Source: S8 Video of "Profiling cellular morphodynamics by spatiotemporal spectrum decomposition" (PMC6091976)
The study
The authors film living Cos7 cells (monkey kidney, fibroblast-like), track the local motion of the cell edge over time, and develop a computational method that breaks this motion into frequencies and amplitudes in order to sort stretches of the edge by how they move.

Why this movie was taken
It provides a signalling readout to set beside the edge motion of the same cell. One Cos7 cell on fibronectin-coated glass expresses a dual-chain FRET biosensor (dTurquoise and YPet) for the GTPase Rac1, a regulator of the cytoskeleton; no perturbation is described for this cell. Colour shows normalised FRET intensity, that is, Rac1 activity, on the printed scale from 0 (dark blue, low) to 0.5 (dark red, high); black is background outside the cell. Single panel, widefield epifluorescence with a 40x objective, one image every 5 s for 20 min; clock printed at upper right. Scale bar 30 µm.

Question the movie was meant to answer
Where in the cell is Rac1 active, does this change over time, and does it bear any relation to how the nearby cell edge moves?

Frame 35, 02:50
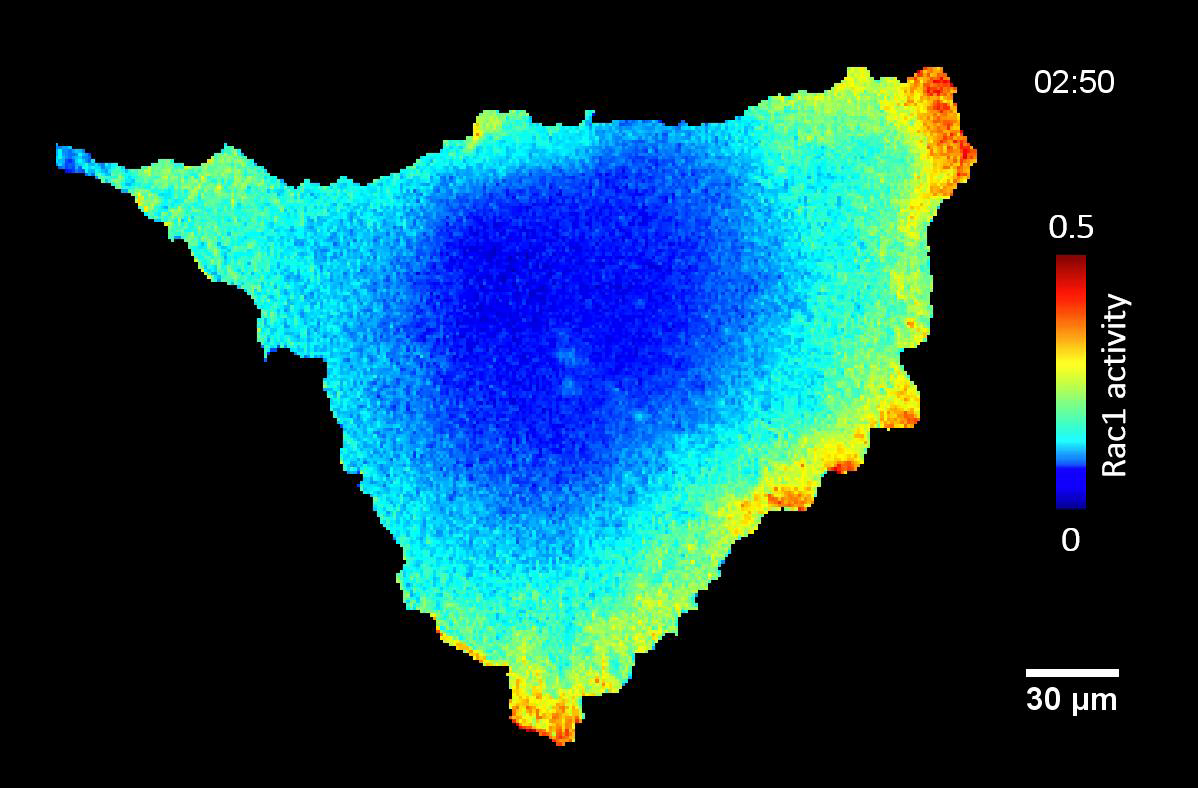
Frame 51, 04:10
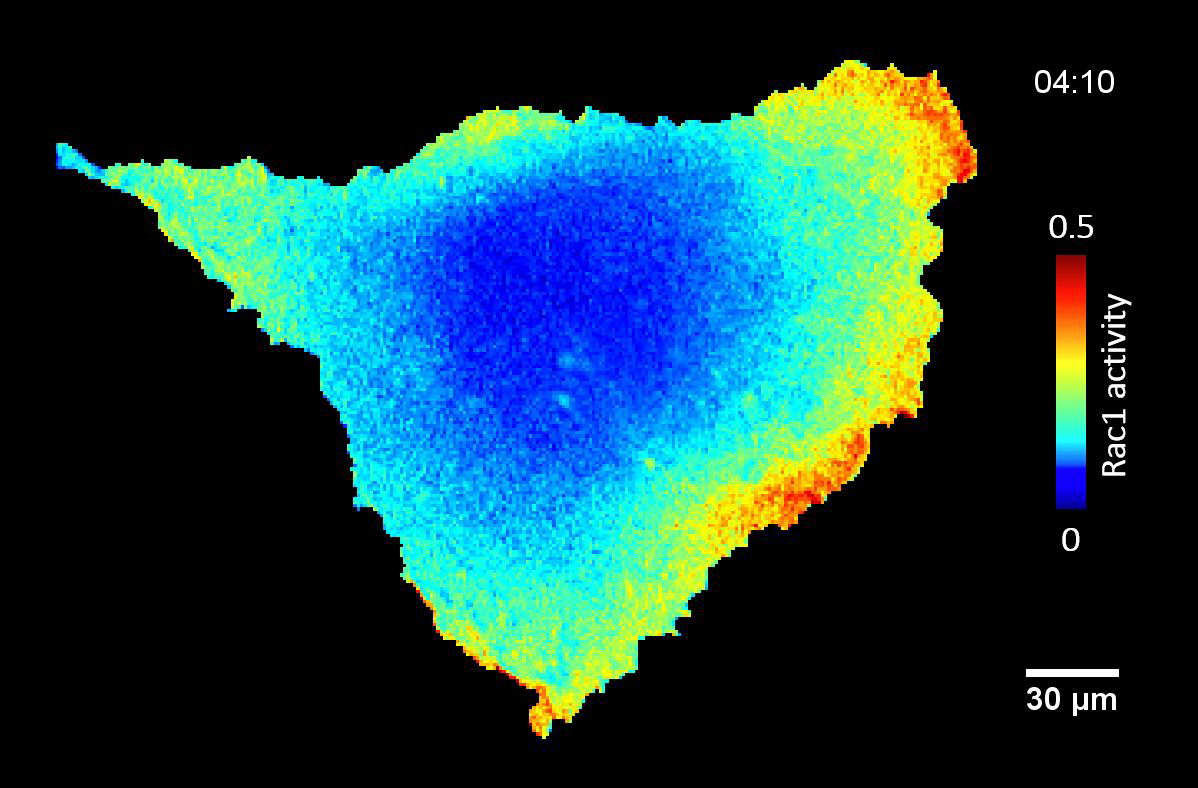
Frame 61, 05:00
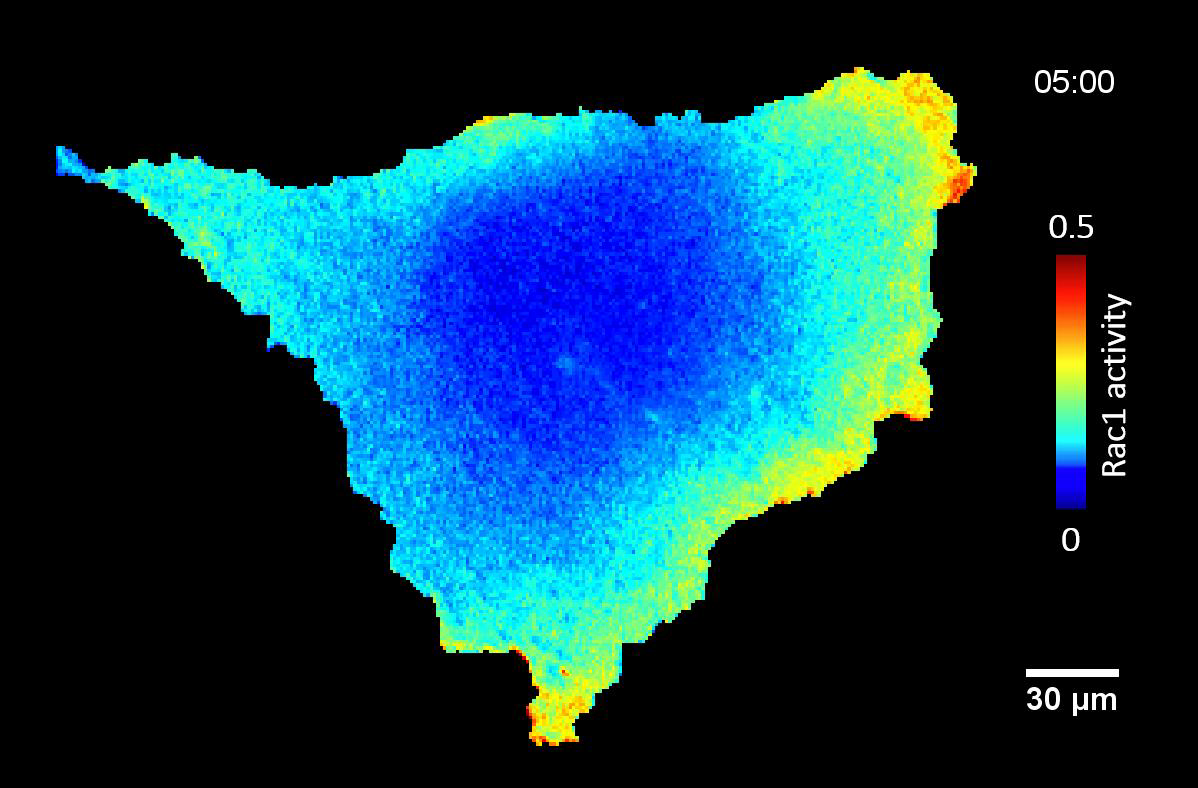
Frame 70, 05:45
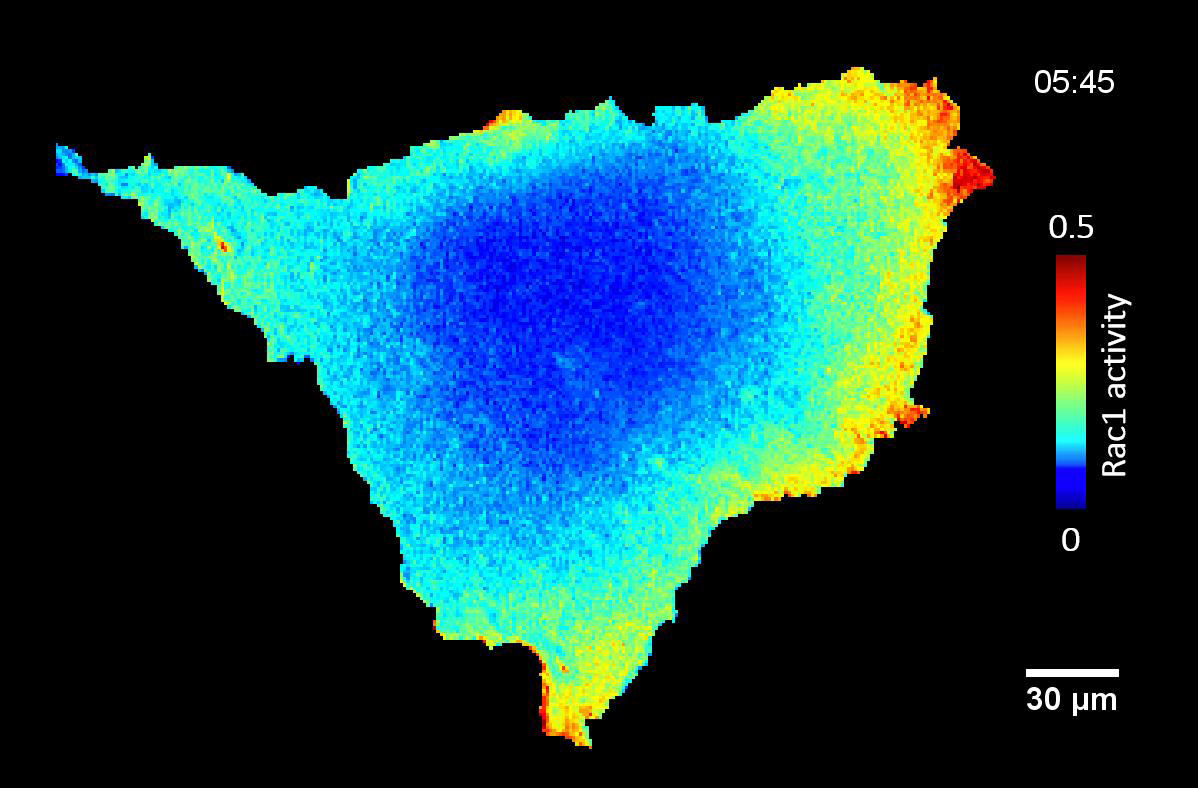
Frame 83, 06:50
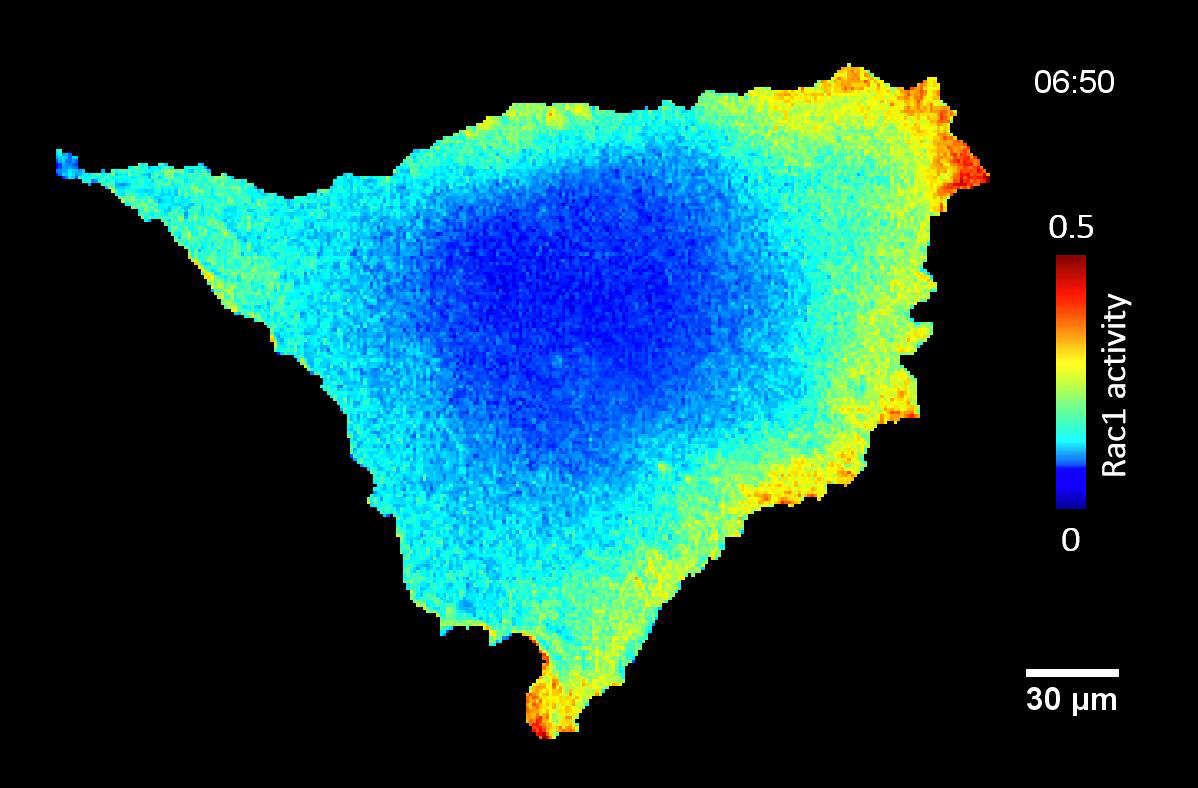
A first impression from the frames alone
The highly active rim stays behind as an internal line when the margin advances past it. Seen: at 04:10 a thin, highly active rim lies on the margin. By 04:30 part of the margin has moved several micrometres farther out, but a bright line remains inside the cell, roughly where the 04:10 rim lay. At 15:25-15:30 a small lobe similarly projects beyond a bright line continuous with the rim. Inference: the rim may be a physical structure, such as a cortical actin cable, membrane ridge or adhesion belt, that holds its place while new membrane extends past it. A ratio error tied only to the thin edge should travel with the edge, so this bears on the notes' unresolved choice between real Rac1 activity and an edge artefact, and would explain why the rim predicts direction poorly.

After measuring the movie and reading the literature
Bright Rac1 rim depends on facing direction
In the one cell filmed, the bright "high Rac1" line moves inward instead of holding its place; the rim it continues from carries a left-right bias that looks like a colour-channel offset, but whether this also makes the inner line is not shown.

What cannot be settled comes first. Separate channels and a thickness or actin marker are absent, so the cause of the inner line is untested. A census of interior lines, made after the first draft, did not show the pattern a channel offset predicts: with rim pixels left out, bright lines were commoner on right-facing margins (32% of windows) than left-facing (13%), and dark lines about equal. The census is noisy, but I no longer claim that inner lines follow facing direction.

What is seen: in one cell, both cited events show a thin high-ratio line inside the left flank of the bottom process. At frames 53-58 it lies 8-14 display pixels in, with a peak of 0.29-0.35 against 0.17-0.20. At 188-193 a lobe has its own bright margin, then a dip, then the line.

In neither event does the line hold its place. In the first it moves inward 2.8 pixels per frame while the margin outside it retreats at 1.7 and the adjoining rim at about 2.0; in the second it also moves inward. Only a neighbouring stretch advances, where the line is faint. Lower-left margins show no excess after being overrun, other facings a small confounded one.

The rim is a separate matter. Its ratio is too high where the margin faces left and too low where it faces right, with the same sign in 237 of 237 frames. This holds within small locations: slope negative in 63 of 67 blocks, and left above right in 24 of 25 blocks that contain both. Velocity does not remove it. A fixed offset between channels is the simplest cause, about 85%, inferred. The paper lists one camera with separate filters, and I found no registration step.

The offset could also make the inner line where a thin flap lies outside a thicker body, since a uniform-activity simulation gives a second maximum there. Reaching the measured 84% rise needs a thin flap and half to one pixel of offset. A right-flank mirror case is weak and mixed. I give this about 50%; real Rac1 on a retracting ridge about 25%, background or sensor-chain error about 15%.

The nearest paper, PMC8418531, documents false gradients at thin edges by another mechanism. The source paper neither reports nor plots the line. What remains is a caution: outermost-window Rac1 in this movie probably carries a facing-dependent bias.

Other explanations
(a) Real Rac1 elevation on a retracting cortical ridge, cable or fold, alone or added to the offset: about 25% for the inner line. For: high amplitude, coherent movement with the retracting rim, interior bright lines also on right-facing flanks. Against: the rim it continues is directionally biased. No actin, myosin or adhesion marker, so untested.
(b) Stationary structure left behind as membrane advances, the reader's reading: about 5%. Against: inward movement in 2 of 2 events. For, weakly: faint line near the old margin in the advancing stretch, frames 53-55, and small positive old-margin excess on several facings.
(c) Low-signal, background or dual-chain distribution error at thin places: about 15% for the line. Documented near edges; needs no facing rule, so the census does not count against it. For the rim it does not predict direction: isotropic term +0.010 against 0.040.
(d) Edge motion between sequential exposures: about 3%. One camera and separate emission filters. Against as main rim cause: left-facing positive at all speeds (+0.052 to +0.027), right-facing negative (-0.030 to -0.017). A weak velocity modulation exists, and it was not tested on the inner line itself.
(e) Decode or compression noise: about 2%; JPEG-like error exists but the line persists over successive frames.

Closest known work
PMC8418531 (opened) is nearest: background and noise create false ratio gradients at thin cell edges, shown in Cos7 among others; a dual-chain Cdc42 sensor had problem areas near the edge. Same: thin-edge ratio error in this type of data. Different: mechanism is noise/background, not direction. Left as new: only the demonstration, in this one movie, that the margin ratio depends on facing direction; a channel offset as such is established image-analysis knowledge.
PMC8942371 (opened by keyword): real Rac1-GTP peaks at maximal local retraction; limited Rac1-GTP at ruffles. Supports rival (a); no inner line in passages read.
PMC4766498 (opened by keyword): Rho GTPases in induced protrusion/retraction; no such line in passages read.
PMC2535565 (abstract only): lamellipodium-lamellum boundary, possible structural analogue of the flap. No paper describing a directional offset in such a sensor was found in checks.

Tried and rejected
Facing rule for inner lines: three censuses did not support it. A check: strong positive ridges 0.0069-0.0098 on left bins and 0.0061-0.0097 on right; strong negative ones commoner on left (0.014-0.019 vs 0.002), opposite to prediction, rim-confounded. A check: bright 7% left vs 49% right (threshold 0.03), rim-confounded. A check, rim excluded: still 13% vs 32%. Claim withdrawn. My first draft also said dark lines sit on right-facing margins throughout; that holds for the rim pixels only. Retention as a general event: undecided for faint retention. Motion between exposures as main rim cause: rejected. Lab-frame stationarity: rejected in 2 of 2. Left-facing region averages that did not fit cleanly: in the far-left process (x<90) bins -120 to -60 averaged -0.011, and right-facing rows there -0.010. First lab-frame script crashed after segment B, redone. S9 as an independent intensity channel: same ratio in grey.

